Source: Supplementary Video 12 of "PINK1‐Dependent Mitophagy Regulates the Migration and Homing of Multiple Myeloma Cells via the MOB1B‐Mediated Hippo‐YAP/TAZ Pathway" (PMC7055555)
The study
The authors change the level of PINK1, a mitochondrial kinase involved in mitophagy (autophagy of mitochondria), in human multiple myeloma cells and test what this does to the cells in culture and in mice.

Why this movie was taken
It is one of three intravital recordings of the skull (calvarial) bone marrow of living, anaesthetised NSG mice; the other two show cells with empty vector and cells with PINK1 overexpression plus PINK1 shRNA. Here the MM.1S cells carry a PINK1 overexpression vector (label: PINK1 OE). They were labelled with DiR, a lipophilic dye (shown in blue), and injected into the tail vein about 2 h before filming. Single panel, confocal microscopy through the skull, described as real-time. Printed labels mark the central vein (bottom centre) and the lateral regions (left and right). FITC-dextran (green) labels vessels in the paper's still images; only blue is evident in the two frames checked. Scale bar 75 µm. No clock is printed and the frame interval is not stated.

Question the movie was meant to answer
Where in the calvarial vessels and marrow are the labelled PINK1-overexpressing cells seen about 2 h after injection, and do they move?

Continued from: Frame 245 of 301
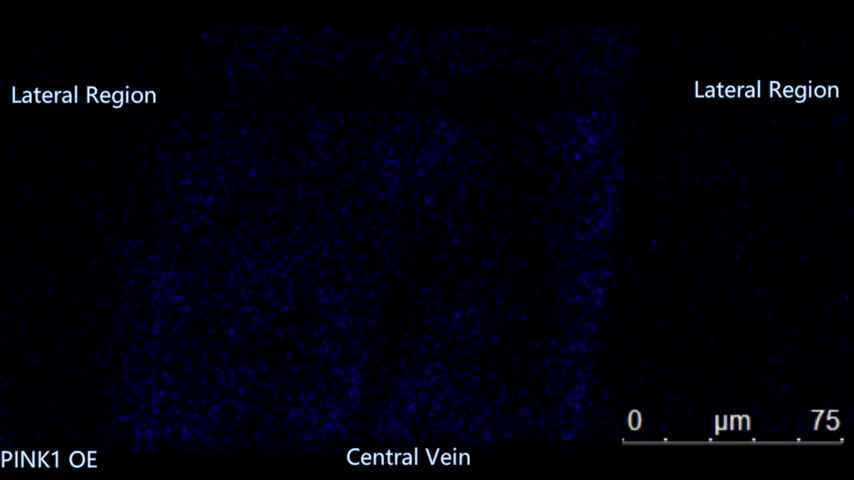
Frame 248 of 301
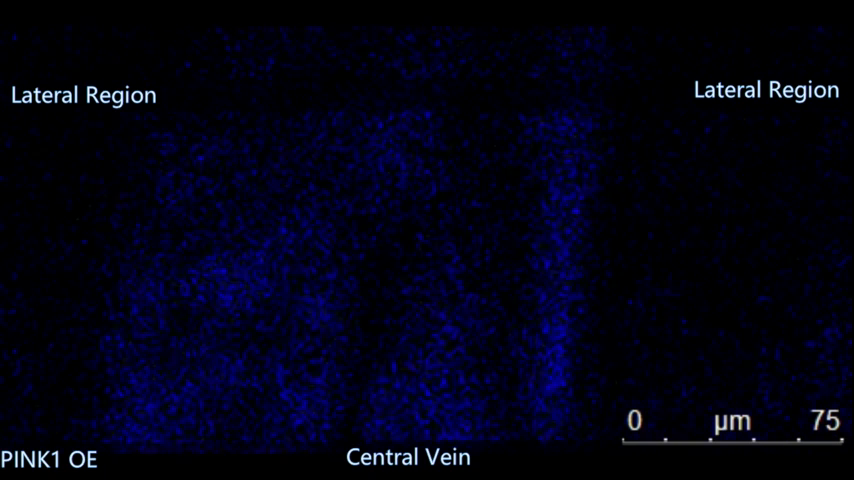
The marrow has probably been displaced a third time, bringing more signal into focus rather than gathering new myeloma cells. The scan is held through frame 247. Then, in one step, the upper strip lies about 10 µm closer to the centre and the lower strip about 8 µm, completing the small movement seen at frame 245. The strip brightens, especially lower down, and the lower haze brightens unevenly with its dark gap still open. Cells arriving independently would be unlikely to share that shift, though some arrival cannot be excluded.

The jumps now fall at frames 71, 159 and 248, and the same number of distinct scans separates each from the next. That regularity strongly suggests a physiological rhythm, most likely slow breathing. One of the two patches has already brightened here, so this scan probably caught the breath at a slightly later phase than the earlier first steps.

The lower lateral region beyond the strip brightens diffusely, as in both earlier episodes. No part of it forms a 10–15 µm body, so no PINK1-overexpressing cell is seen entering the marrow there.

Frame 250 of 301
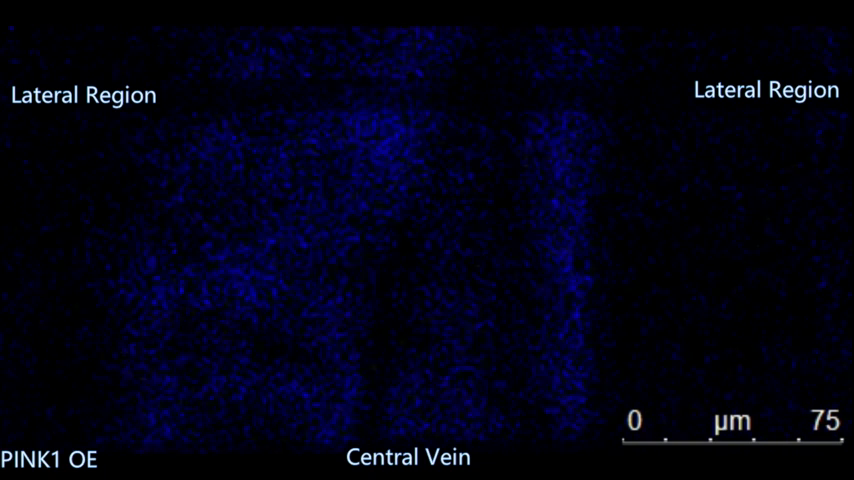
The marrow probably tilted or changed depth again, bringing signal in the upper central haze into focus while signal near the base left it, rather than myeloma cells travelling up the vein. After one held-over scan, the upper patch brightens in one step and a faint diagonal band links it to the other patch, which was already evident. At the same time the lower haze dims, and the lower strip dims and lies about 5–6 µm farther outward, with the dark gap moving the same way. Cells arriving above would not explain these linked changes below.

The order, strip shift and then upper patch, recurs a third time. The upper strip hardly moves, unlike the 6–8 µm inward shifts at this stage before, as if the breath were sampled slightly later and the lower tissue were already returning. The returning patch marks a fixed structure at another depth, but attached cells, dye in a vessel and autofluorescence still look alike. No PINK1-overexpressing cell is resolved in the lateral regions.

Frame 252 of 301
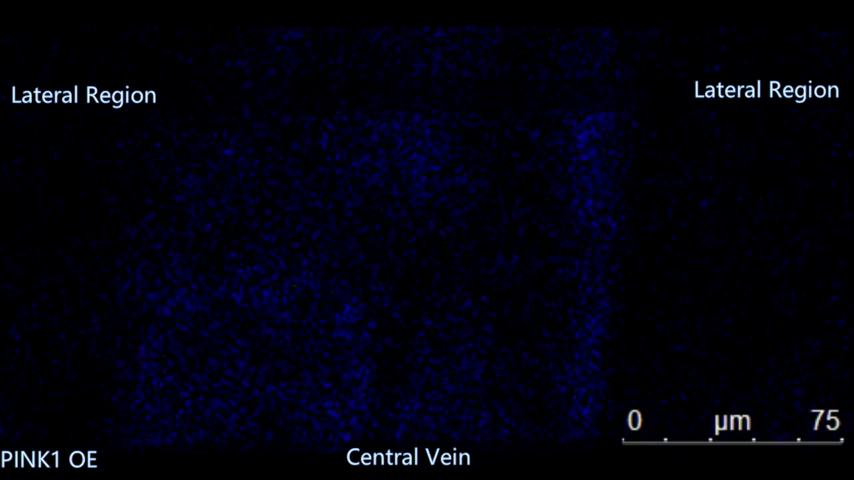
The marrow is probably swinging back a third time, carrying the signal outward and partly out of focus, rather than myeloma cells releasing the vessel wall together. After one held-over scan, the upper strip lies about 9 µm farther outward in a single step, while its lower part moves about 6 µm and dims. The upper patch fades to a remnant displaced outward by a similar amount, and the other patch, the diagonal band and most of the haze thin at once. The uneven shift again suggests tilt or local deformation.

This stage has now come at frames 75, 163 and 252, keeping the same spacing in distinct scans from each jump. Here the strip is already almost back at its resting place, whereas at the two earlier return steps it still lay several micrometres short of it. Repeats that share an order but differ in detail are what real breaths would give.

The outward shift is not homing: no PINK1-overexpressing cell is resolved in the lateral regions.

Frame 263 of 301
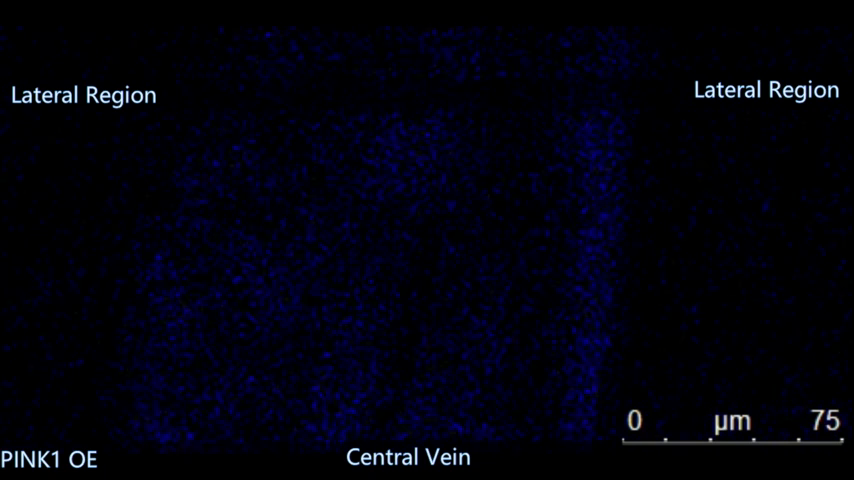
The marrow has probably settled after its third displacement, and the PINK1-overexpressing myeloma cells again show no resolvable arrival, detachment or crawling. In the first distinct scan after frame 252, the strip lies only about 1–2 µm farther outward while the upper patch nearly merges with the haze. By frame 256 the patch is evident again, and the strip then wavers by about a micrometre. The lower haze keeps changing between scans and its dark gap is less distinct at the end, but neither is more than flicker, and total signal eases down slightly as it did after the earlier displacements.

The last outward step is smaller than the 4–5 µm seen before because the tissue had already returned further by frame 252. That variation suits breaths caught at slightly different phases.

The return of the layout again shows an outline fixed in the animal, without identifying it as adherent cells. The lateral regions gain no resolvable cell, so homing remains untested.

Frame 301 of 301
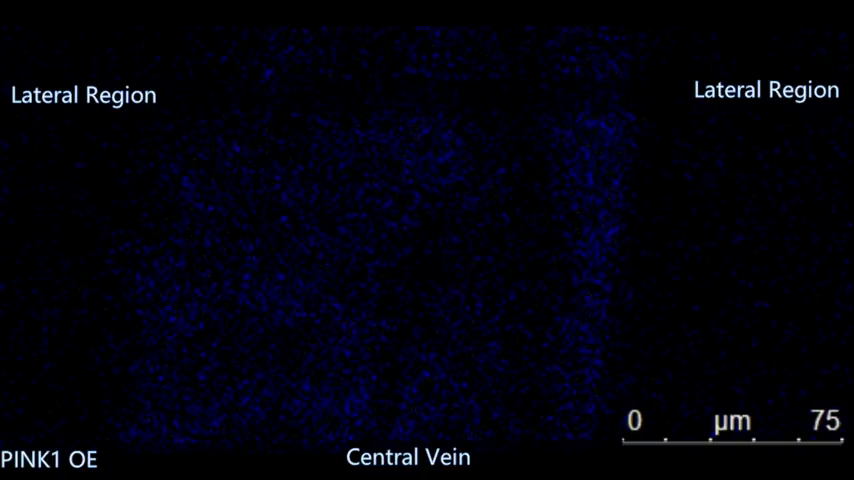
The PINK1-overexpressing myeloma cells end the recording with no resolvable arrival, arrest or movement into the lateral marrow. The strip keeps its place beside the central haze; its upper part looks broader and more diffuse in some scans, including the last, but that comes and goes. The upper patch persists and the dark gap varies in clarity, without lasting gain or loss of signal. No fourth displacement appears, and none was due this soon at the earlier spacing.

Overall, a weak signal of uncertain source stays in the central territory and moves when the marrow is displaced, most likely by slow breathing. Outside those displacements no scan contains a bright, cell-sized body, although such bodies are frequent in the companion movies of empty-vector cells and of cells with PINK1 overexpression plus shRNA. That is compatible with PINK1-overexpressing cells entering the marrow poorly, but also with few labelled cells reaching this narrower field at all. Deciding would need resolved cells, visible FITC-dextran, matched fields in several mice and longer tracking.

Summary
Circulating myeloma cells first attach to marrow vessels through selectins, VLA-4 and CXCR4–CXCL12 signalling, and some then cross into the marrow; this is known from other work (PMC6372527). PINK1 marks damaged mitochondria for autophagy, so overexpressing it could alter the energy supply or signalling behind these steps. This movie, begun about 2 h after injection, resolves none of them.

From frame 1 to frame 301, weak signal, presumably DiR but possibly autofluorescence, stayed as a central haze plus a denser strip along one side, with both lateral regions nearly empty. Three brief displacements began at frames 71, 159 and 248, the third with a small lead-in at 245. In each, the strip jumped about 7–10 µm toward the centre, the upper patch brightened one scan later (73, 161, 250), and the signal swung back after another (75, 163, 252). Brightness then eased down over the following scans and the layout recovered. The marrow probably moved with slow breaths. Outside these displacements no 10–15 µm cell was seen to arrive, pass, arrest or crawl.

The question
This movie answers the question only partly. The signal lies in the central territory labelled as the vein, with little in the lateral regions, as frames 1, 245 and 301 show. It cannot be assigned to PINK1-overexpressing cells, because no single cell is resolved and FITC-dextran does not outline the vessel wall. A diffuse central haze is also present with empty-vector cells, so the haze alone is not a sign of PINK1. What differs is that bright, cell-sized bodies appear often in the empty-vector and PINK1-plus-shRNA movies, in the central and lateral parts, and not here. The authors describe circulating cells in the central vein but not in the lateral region; the second half fits these frames, while the first cannot be confirmed cell by cell.

No migration is visible: the shifts at frames 71–77, 159–166 and 245–254 reverse and move most of the signal together. The empty lateral regions are compatible with poor entry into the marrow, but also with few labelled cells reaching this field, which is about 290 µm wide against about 460 µm in the companions. One field, covering perhaps ten seconds, cannot show that PINK1 impairs homing.

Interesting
1. The marrow moves rhythmically. The three jumps are separated by equal numbers of distinct scans (88 and 89 frames), their noise is unrelated, so they are not a replay, and both companion movies brighten recurrently about every 50 frames. I am fairly confident of breathing. If playback is 30 frames per second, the rate here is about 20 per minute, slower than the 75 or so measured under isoflurane at 90 minutes (PMC4858227), so deep anaesthesia or slowed playback is implied. Timestamped scans with a breathing trace would decide.

2. The strip, roughly 12–18 µm wide, and the dark gap in the haze return to place after all three displacements. Their outline is fixed in the animal, but that does not mean the contents are still: blood carrying shed dye or unresolved cells would look the same, as would adherent cells or autofluorescent tissue. An uninjected mouse, cells with a genetic fluorescent marker and visible FITC-dextran would separate these.

3. An upper patch about 25 µm wide and a smaller one of about 10–15 µm, with a faint diagonal band between them, brighten in nearly the same places in every displacement, while the whole field brightens too. They may be fixed structures at another depth, perhaps a tributary where cells could lodge. This is a guess. A z-stack with labelled endothelium would test it.

